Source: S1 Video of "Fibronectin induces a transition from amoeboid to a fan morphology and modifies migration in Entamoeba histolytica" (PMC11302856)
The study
The authors use live imaging, a flow chamber, cytoskeleton inhibitors and image analysis to study how trophozoites (the motile form of this human gut parasite) adhere and move on bare glass and on glass coated with fibronectin, a tissue matrix protein.

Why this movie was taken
It is part of the adhesion test. Strain HM-1:IMSS trophozoites were loaded in a laminar flow chamber for 15 min at 37°C, then buffer (PBS) was pumped through at an increasing rate. Two representative runs are shown side by side: non-coated glass (left, labelled Glass) and fibronectin-coated glass (right, labelled Fibronectin). No inhibitor is mentioned. Images are transmitted light, 10x objective, about 3 per second, with no fluorescent marker. Text in each panel gives image number, time in seconds and flow rate in ml/min; the clock runs from 0 to about 122 s. Scale bar labelled 5 µm. Flow direction is not stated. The Methods' flow ramp (to 38.4 ml/min in 115 s) does not match the printed values, so use the printed ones.

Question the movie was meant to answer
How do trophozoites on each surface respond as the flow rate increases?

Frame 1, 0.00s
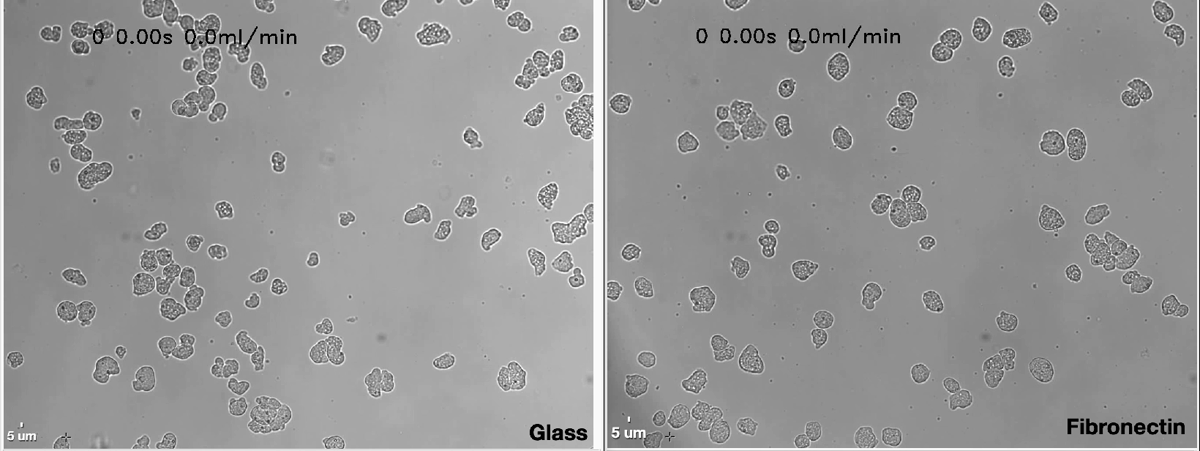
These are *Entamoeba histolytica* trophozoites, single-celled amoebae that crawl by pushing out lobes of cytoplasm. In this species, other work shows that actomyosin contraction raises internal pressure and drives blebs where membrane separates from the cortex, while contacts beneath the cell provide grip. Bare glass offers only nonspecific attachment, whereas fibronectin can engage surface receptors, including a β1-integrin-like one, and organise actin into adhesion structures. That grip matters when the parasite invades tissue. The rising flow will drag on each cell body, testing whether its contacts hold, slip or peel; a flatter cell should feel less drag than a tall, rounded one.

At 0 ml/min, after 15 min of settling, both surfaces carry many trophozoites, singly and in clumps, their cytoplasm granular with vesicles and vacuoles. On glass, many cells are elongated or lobed, and the close-up shows blunt protrusions, some smooth and probably blebs, which suggests active, polarised amoebae. On fibronectin, more cells look compact and rounded, though several have small protrusions. One still image cannot show whether they are moving, and being on the surface does not prove attachment, since unattached cells would also rest there. Neighbours in clumps may also hold one another, so their resistance may not reflect the substrate alone.

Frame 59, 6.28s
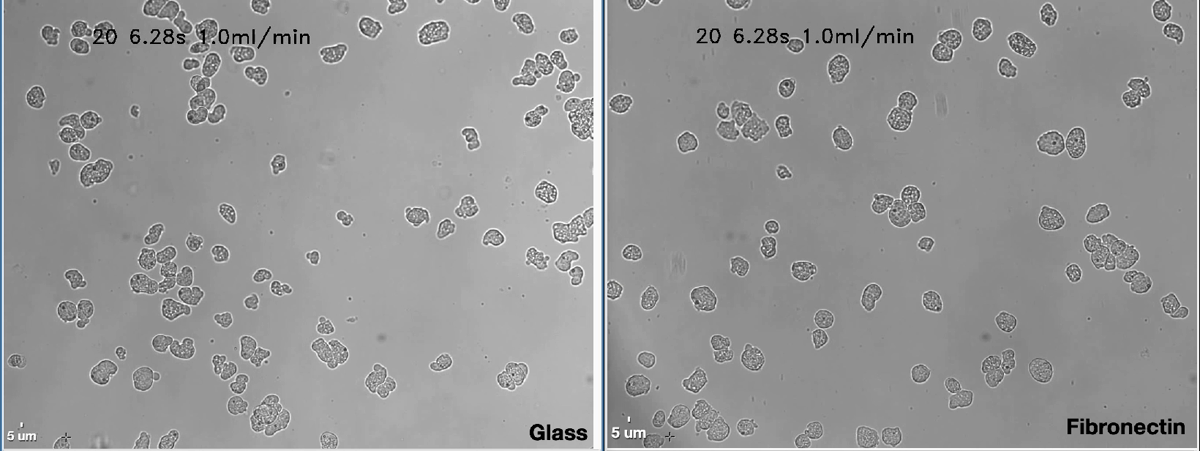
At 1.0 ml/min the drag is still too weak to overcome the trophozoites' hold on either surface: almost every cell and clump can be matched to its starting place, and I see no clear detachment. This supports real attachment, by the cells or by their neighbours in clumps, rather than simple resting. Blurred streaks between cells on fibronectin are probably loose material carried past in the flow.

The amoebae on glass are clearly active. Within about 6 s, several round up, bend or push out smooth, granule-poor lobes, while others draw elongated ends in. These lobes point in different directions, so they probably reflect internal pressure and blebbing rather than passive bending by the flow. Cells on fibronectin also reshape, but more modestly, and most keep compact outlines. More contacts or a stiffer cortex could explain this, but cell-to-cell variation could too, and quieter shape does not yet demonstrate stronger adhesion.

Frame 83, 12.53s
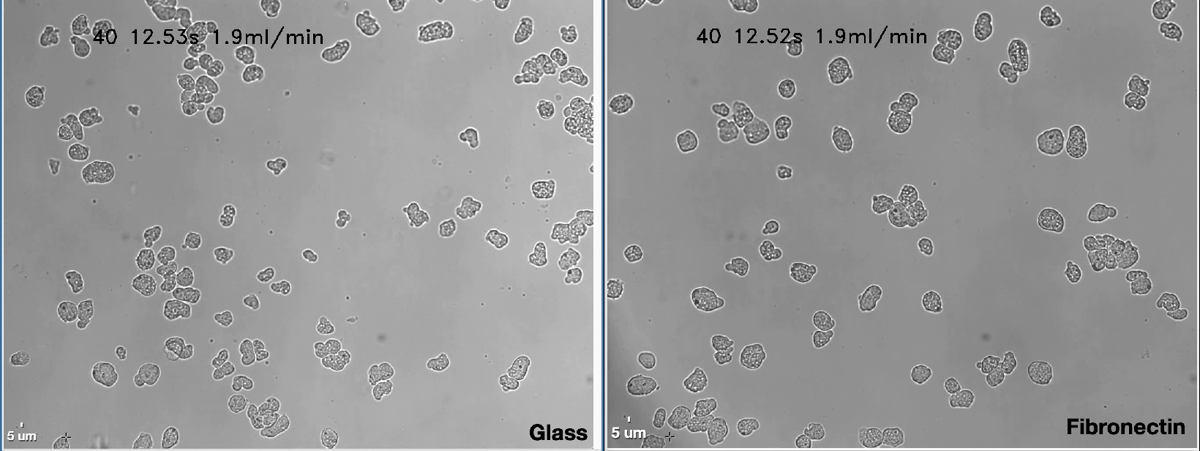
Both populations still hold as the flow nearly doubles to 1.9 ml/min: isolated trophozoites and clumps stay close to their earlier positions, with no clear detachment or shared downstream shift. Their contacts therefore still balance the drag, and this range does not yet separate fibronectin from bare glass.

The amoebae keep remodelling while anchored. On glass, one spindle-shaped cell shortens, then becomes dumbbell-shaped with granules in both halves, so the new lobe holds granular cytoplasm. That is probably contraction squeezing cytoplasm through a narrow waist; a few seconds of shape change does not show division. A larger neighbour draws in its uneven ends and rounds up, while other cells push out small, smooth knobs, probably blebs. In the crowded chain, cells shift against one another, but overlap obscures individual boundaries.

On fibronectin, several cells also acquire waists or side lobes, weakening my earlier suggestion of a stiffer cortex there. Grip and shape activity evidently coexist on both surfaces.

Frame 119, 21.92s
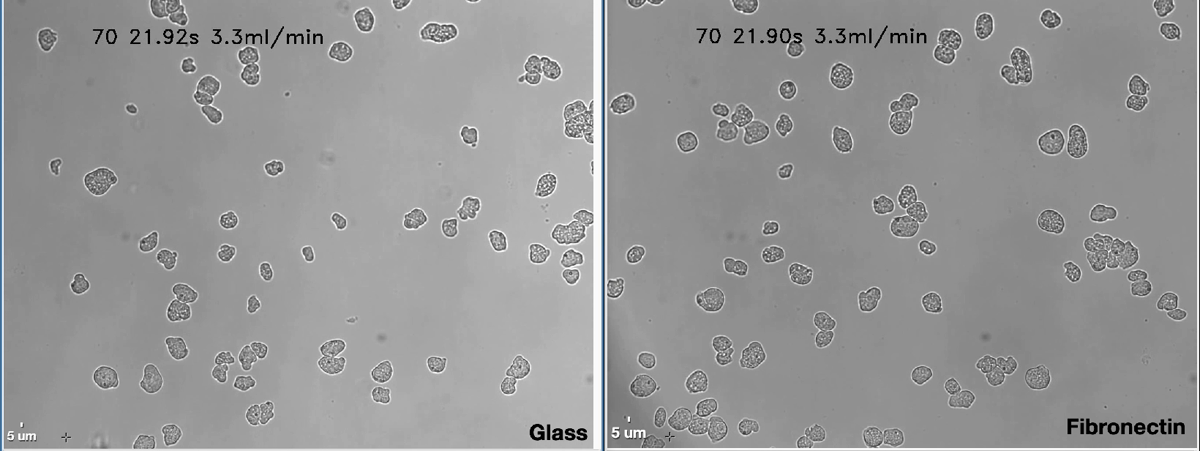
Bare glass now separates from fibronectin: drag has exceeded the grip of the weaker trophozoites on glass, and roughly a third have left the field by 3.3 ml/min. Loss is under way at 2.4 ml/min, when cell-sized smears, all along one axis, are probably amoebae swept past by the flow. It slows after 2.8 ml/min, as would be expected if the weakly held cells go first.

Crowded clumps thin markedly, probably because some members sat on neighbours or had little contact with the glass; one overlapping pair is reduced to a single cell. Isolated amoebae are lost too, including one rounded cell that briefly outlasts its neighbour, so broken cell–cell contacts alone cannot explain this. Survivors still bleb and change shape in place.

On fibronectin, I see no clear loss, even from clumps. Receptor–ligand contacts would explain this, but the movie cannot identify the receptor, and this is one run per surface.

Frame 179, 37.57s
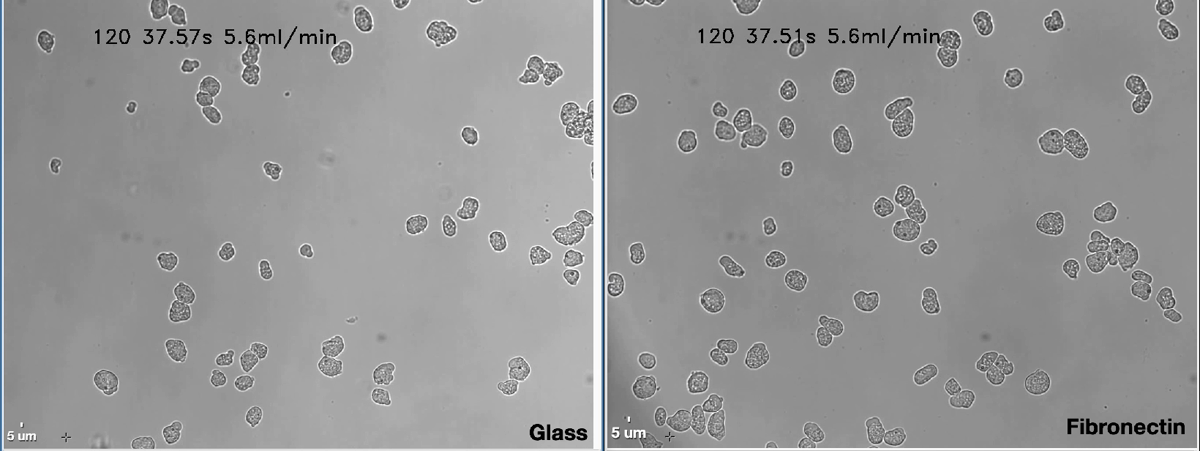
Glass is still losing trophozoites as flow climbs from 3.3 to 5.6 ml/min, but more slowly: roughly ten more go over about 16 s, scattered across the field. The losses range from small isolated cells to one large one, so size alone does not set grip. Survivors barely shift before they go, suggesting abrupt failure of the remaining contacts rather than prolonged sliding, though short slips could be missed.

The amoebae that hold on glass also calm down. Isolated cells followed from the start now change outline less than half as much every 3 s as they did up to 1.9 ml/min, and several lobed ones smooth into ovals; fibronectin-bound cells, quieter from the outset, change little. The same cells are compared, so loss of the liveliest cannot be the whole explanation. Rising drag or exchange into PBS could damp protrusion, but the movie does not say which. Some activity persists: one lone amoeba draws in its tapered end, pushes out a small lobe, probably a bleb, then disappears.

Fibronectin is no longer loss-free: an overlapping pair shifts and reshapes, then leaves one round cell, and at least one other amoeba near the field edge seems to be missing. Most cells still hold in place, so the coating probably raises the threshold for detachment rather than abolishing it.

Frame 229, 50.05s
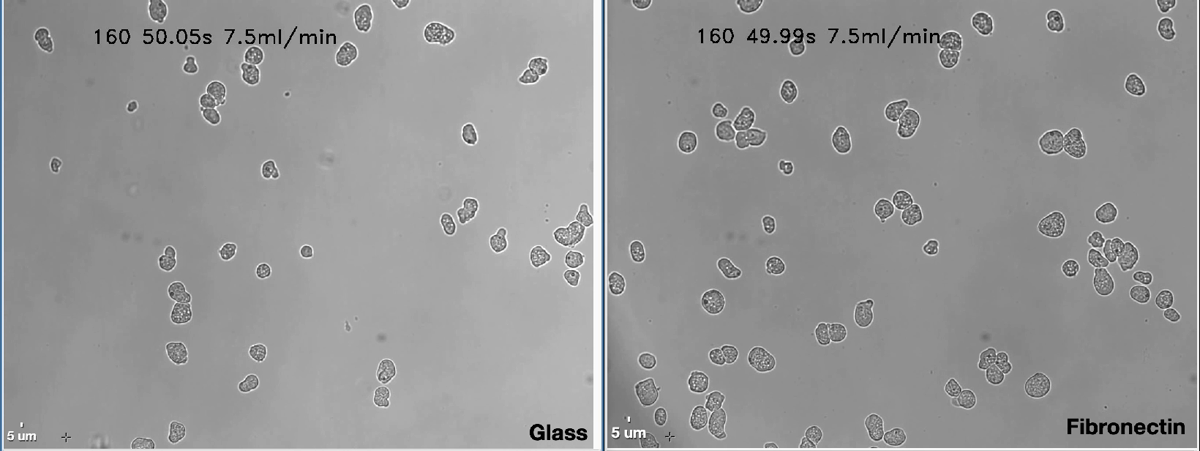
Fibronectin's grip is now failing for a larger minority of trophozoites: as flow rises from 5.6 to 7.5 ml/min, roughly ten leave the coated surface, including several isolated, compact cells and individual members of clumps. These separate losses suggest wide cell-to-cell variation, perhaps in contact area or receptor engagement, and fit a raised detachment threshold rather than unbreakable adhesion.

Glass also loses roughly a dozen or more amoebae. The large, rounded loner near the lower edge goes, while several tiny cells persist, as expected if a bigger body catches more drag, although other large cells still hold. A crowded clump at the field edge thins and compacts before vanishing, perhaps because its anchoring members gave way, while other pairs lose one partner first.

Survivors keep remodelling on both surfaces. One fibronectin-bound cell broadens a side lobe against its neighbours, while an edge cell on glass extends a blunt protrusion. Shape activity therefore continues under load, without showing whether it strengthens or weakens grip.

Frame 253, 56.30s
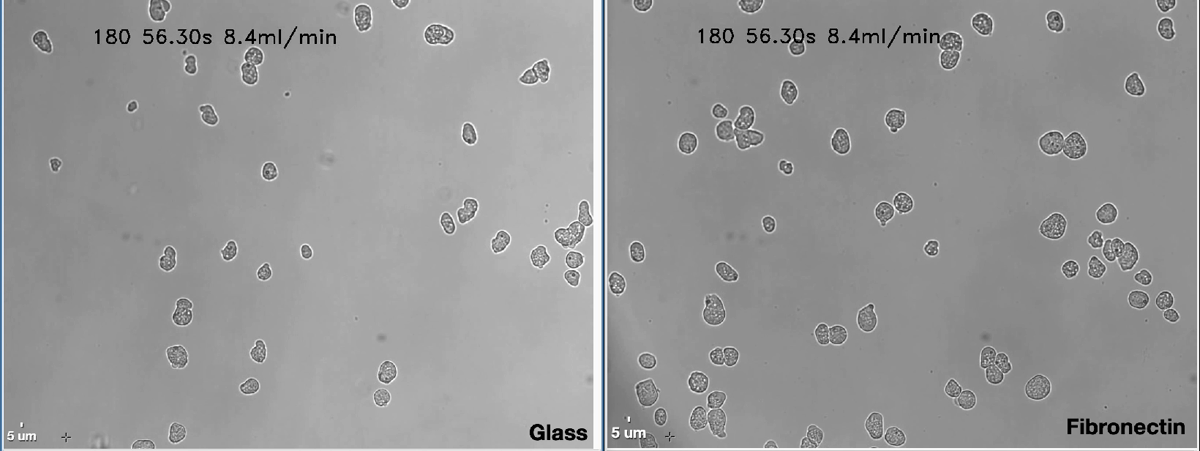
Attachment is now failing at a similar, slow pace on both surfaces as flow rises from 7.5 to 8.4 ml/min: about four trophozoites leave glass and about five leave fibronectin. Glass holds fewer cells by now, and its survivors have already been selected for grip, so similar losses do not mean the two surfaces are equally adhesive.

Clump members go first in several places. A trio on glass loses two cells within about 3 s, while the third stays put, so it was evidently anchored itself rather than held by its partners. On fibronectin, a pair and a trio each lose one member. Large isolated amoebae also go on both surfaces, consistent with greater drag, though some equally large ones hold.

Survivors keep remodelling. On glass, one rounded cell pushes out a small knob, probably a bleb, while others draw lobes in; on fibronectin, a round cell elongates into a pear shape. Both extension and retraction are therefore compatible with holding on.

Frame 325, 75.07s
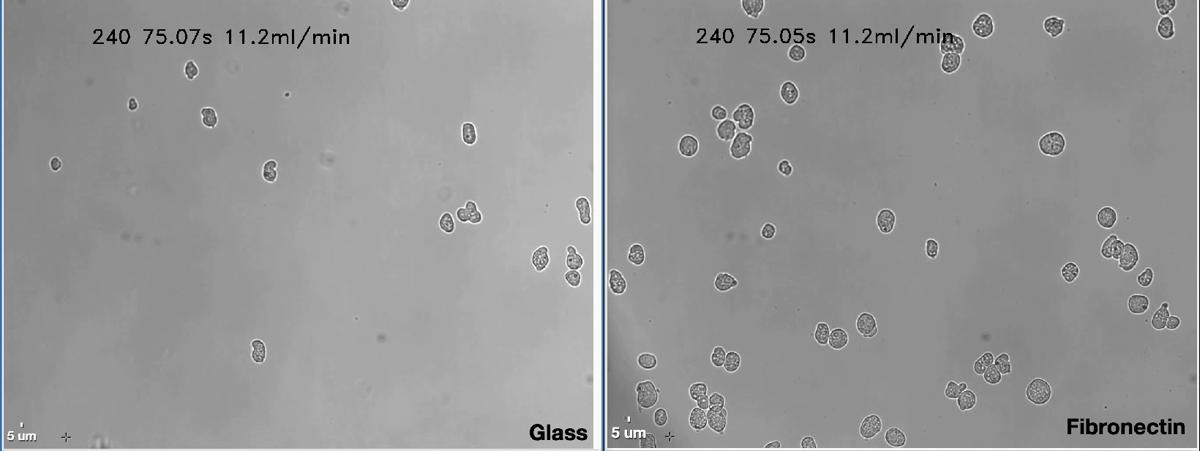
Glass is again losing trophozoites much faster than fibronectin as flow climbs from 8.4 to 11.2 ml/min: about 20 of 35 leave glass, against roughly 11 of 63 on fibronectin. The similar pace noted earlier was therefore brief. Glass losses come mostly in the first 6 s, then slow, as expected if a less firmly held group goes first.

Fibronectin-bound cells that stay now begin to yield without releasing: of 13 isolated ones followed through the interval, nine edge the same way along the flow axis and none clearly moves the other way, by about a tenth of a cell diameter. Upstream and downstream ends move together while specks fixed in the field do not, so contacts probably slip or renew. The few survivors tracked on glass show no such shared shift.

On glass, one lobed amoeba rounds up before vanishing, while a large member of the edge cluster keeps changing its lobes, elongates and then goes. The cells beside it stay, so they hold the glass themselves. Large cells and clump members are lost on fibronectin too, but many clumps persist.

A two-lobed survivor on glass pushes out a small knob that grows into a third lobe within about 3 s, probably a bleb filling with cytoplasm. Protrusion evidently continues under this drag, though it may not improve grip.

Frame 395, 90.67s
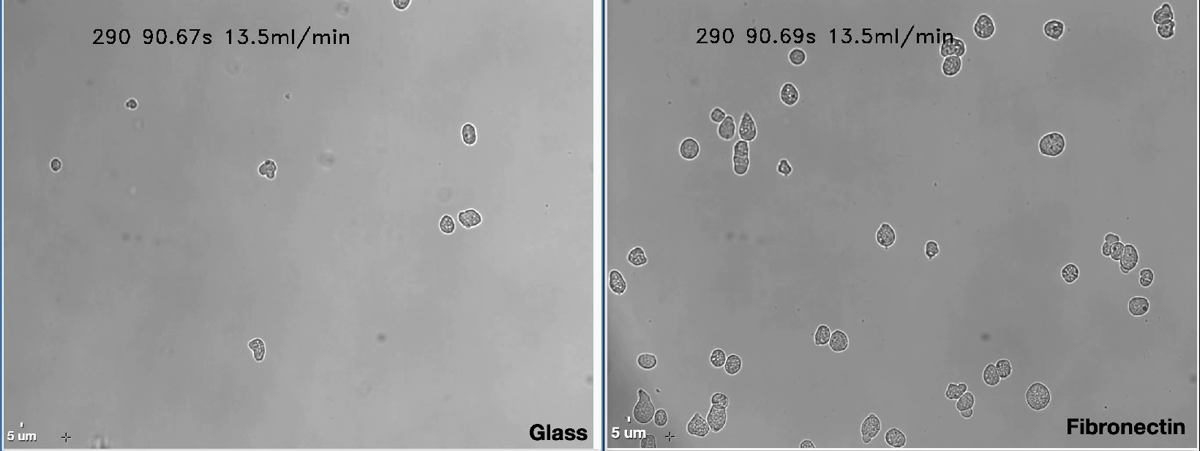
Drag now seems to stretch trophozoites on fibronectin without always breaking their grip. As flow rises from 11.2 to 13.5 ml/min, several become teardrops with their narrow ends pointing the same way, while most other isolated cells keep creeping toward the blunt-end side, their upstream ends included, by amounts that differ between cells. The teardrops are probably held by an upstream patch while the body is pulled downstream, and the others probably slip or renew contacts, although a crawling amoeba's rear can also taper. One lengthens over about 6 s and then goes, so detachment can be preceded by gradual deformation here, not only abrupt release; another near the lower edge tapers but holds.

The lowest member of a four-cell clump pushes a small, smooth, granule-free lobe downstream. The lobe swells within about 3 s and is granular by 6 s, as expected of a bleb that inflates and then fills with cytoplasm. Downstream protrusion and firm attachment can thus coexist.

Glass loses 6 of about 14 amoebae, against roughly 9 of 52 on fibronectin. Three isolated cells on glass go in the first 3 s; after a pause, a touching pair and a nearby cell vanish together, perhaps through collision or similar thresholds. The three-lobed survivor draws its lobes into one rounded body, supporting its reading as a single cell.

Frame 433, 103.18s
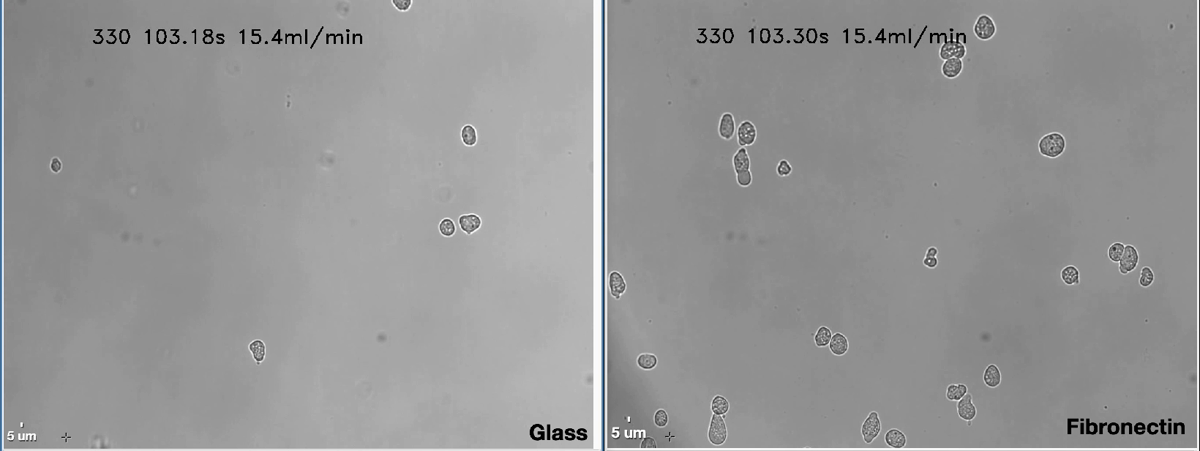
Fibronectin's grip is now failing across a broad range of trophozoites: as flow rises from 13.5 to 15.4 ml/min, roughly 16 of 43 leave, against 2 of 8 on glass. Losses on fibronectin continue throughout instead of coming in one burst, probably because rising drag keeps passing the thresholds of different cells. Isolated and clumped cells both go, including a strongly tapered teardrop. Two look pale but sharply outlined in the last image before they are gone; they probably left partway through that exposure, and this is not evidence of lysis.

Tapering does not commit a cell to release: another teardrop draws in its narrow end, rounds up and holds. In its clump, the neighbour that blebbed earlier narrows upstream and inflates a second smooth, granule-poor downstream lobe, probably another bleb, perhaps helped by drag.

On glass, a lobed amoeba becomes oval and shifts slightly downstream within about 3 s, then goes, so gradual yielding is not confined to fibronectin. Two neighbouring survivors also creep that way while others stay put, suggesting local slipping or stretching rather than image drift.

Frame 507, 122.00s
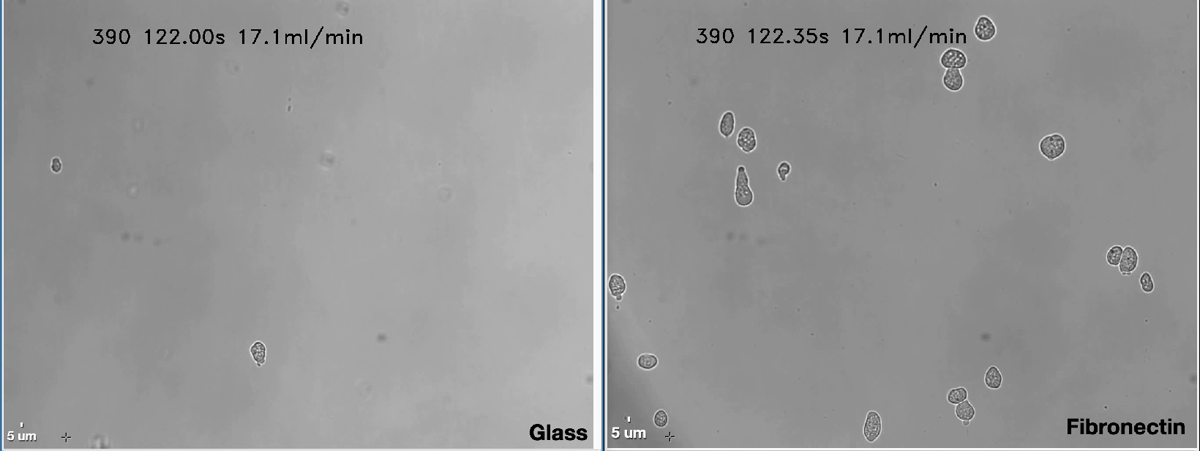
Fibronectin keeps a clear advantage to the end: as flow rises from 15.4 to 17.1 ml/min, about 8 of 26 trophozoites leave it, against 4 of 6 on glass. That leaves roughly 18 and 2. Most fibronectin losses come within the first 6 s. Flow has levelled off at 17.1 ml/min for the last 6 s or so; glass loses no cell in that time, but fibronectin still loses one, so contacts can also fail under steady drag, and so few cells cannot separate load from time under load.

One teardrop on fibronectin thins at its upstream end into a narrow neck, then goes, while its upstream partner holds for several more seconds. This fits contact failing after the load concentrates on a small patch.

In another clump, the smooth lobe described earlier fills with granules, strengthening its reading as a bleb. The cell then inflates a third downstream lobe, fills it within about 9 s and ends as a teardrop. Over this interval its upstream tip also moves downstream by roughly half a cell diameter, so it slips or crawls rather than only stretching, while a neighbour barely moves; repeated blebs and a following rear would fit bleb-driven crawling helped by drag. Both remaining glass cells are small, perhaps because they catch less drag.

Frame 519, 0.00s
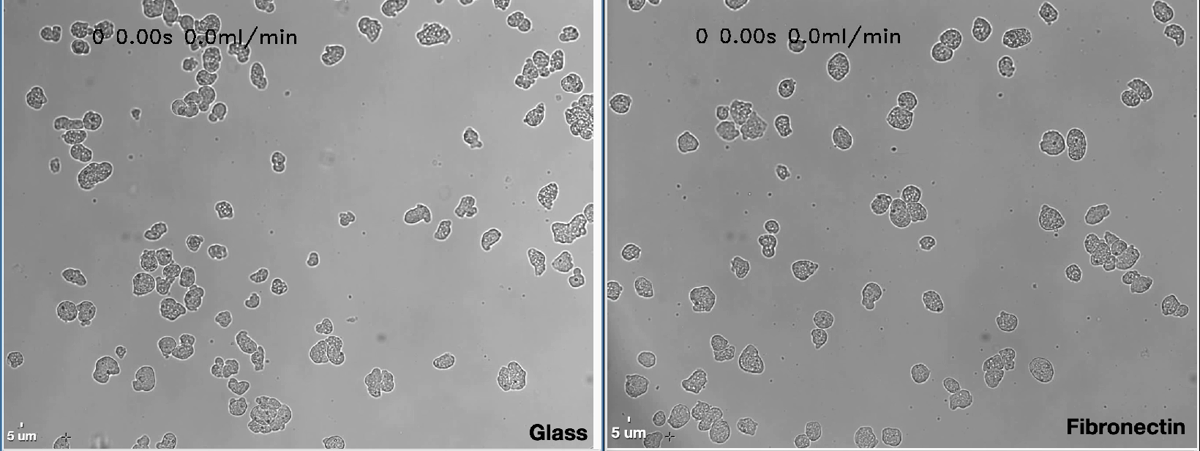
No recovery has occurred: the clock has returned to 0.00 s and 0.0 ml/min, so the field refills because the movie restarts, not because trophozoites reattach.

Setting start beside end sums up the experiment. Glass begins with roughly 90 or more amoebae, singly and in clumps, and keeps 2 at 17.1 ml/min; fibronectin begins with roughly 80 and keeps about 18. The coating therefore probably shifts the range of drag that cells can withstand upward, without making attachment permanent. Specific receptor contacts remain the likely explanation, but this movie does not identify them.

Several survivors match cells near their starting positions, including a small one on each surface and a large rounded one on fibronectin that lost its neighbour. Their contacts probably held throughout, while the rest of the cell stayed free to reshape. The large survivor also shows that small size is not required for holding, although both survivors on glass are small.

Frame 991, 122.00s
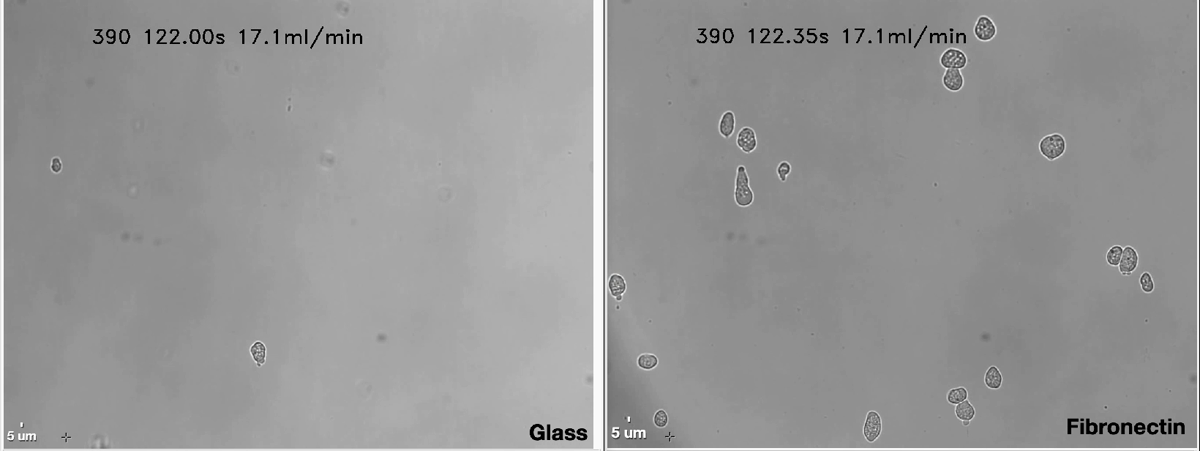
The system has not responded anew: this is the same endpoint reached earlier at 17.1 ml/min, so the emptying since the restarted 0.00 s view condenses the whole ramp and is not abrupt detachment. Glass again retains 2 trophozoites and fibronectin about 18.

Compared with the start, holding on and staying put are separable. On fibronectin, several lone amoebae sit almost where they began, including the small one beside the teardrop. By contrast, two surviving pairs lie up to about one cell length downstream, and the teardrop now lies downstream of the four-cell clump it probably came from. Local contacts may therefore slip or renew while some grip persists, although crawling could contribute.

Drag does not set shape alone: one fibronectin survivor is broad across the flow, while the teardrop lies along it. One survivor on glass probably lost its touching partner yet kept its position, so its own contacts held.

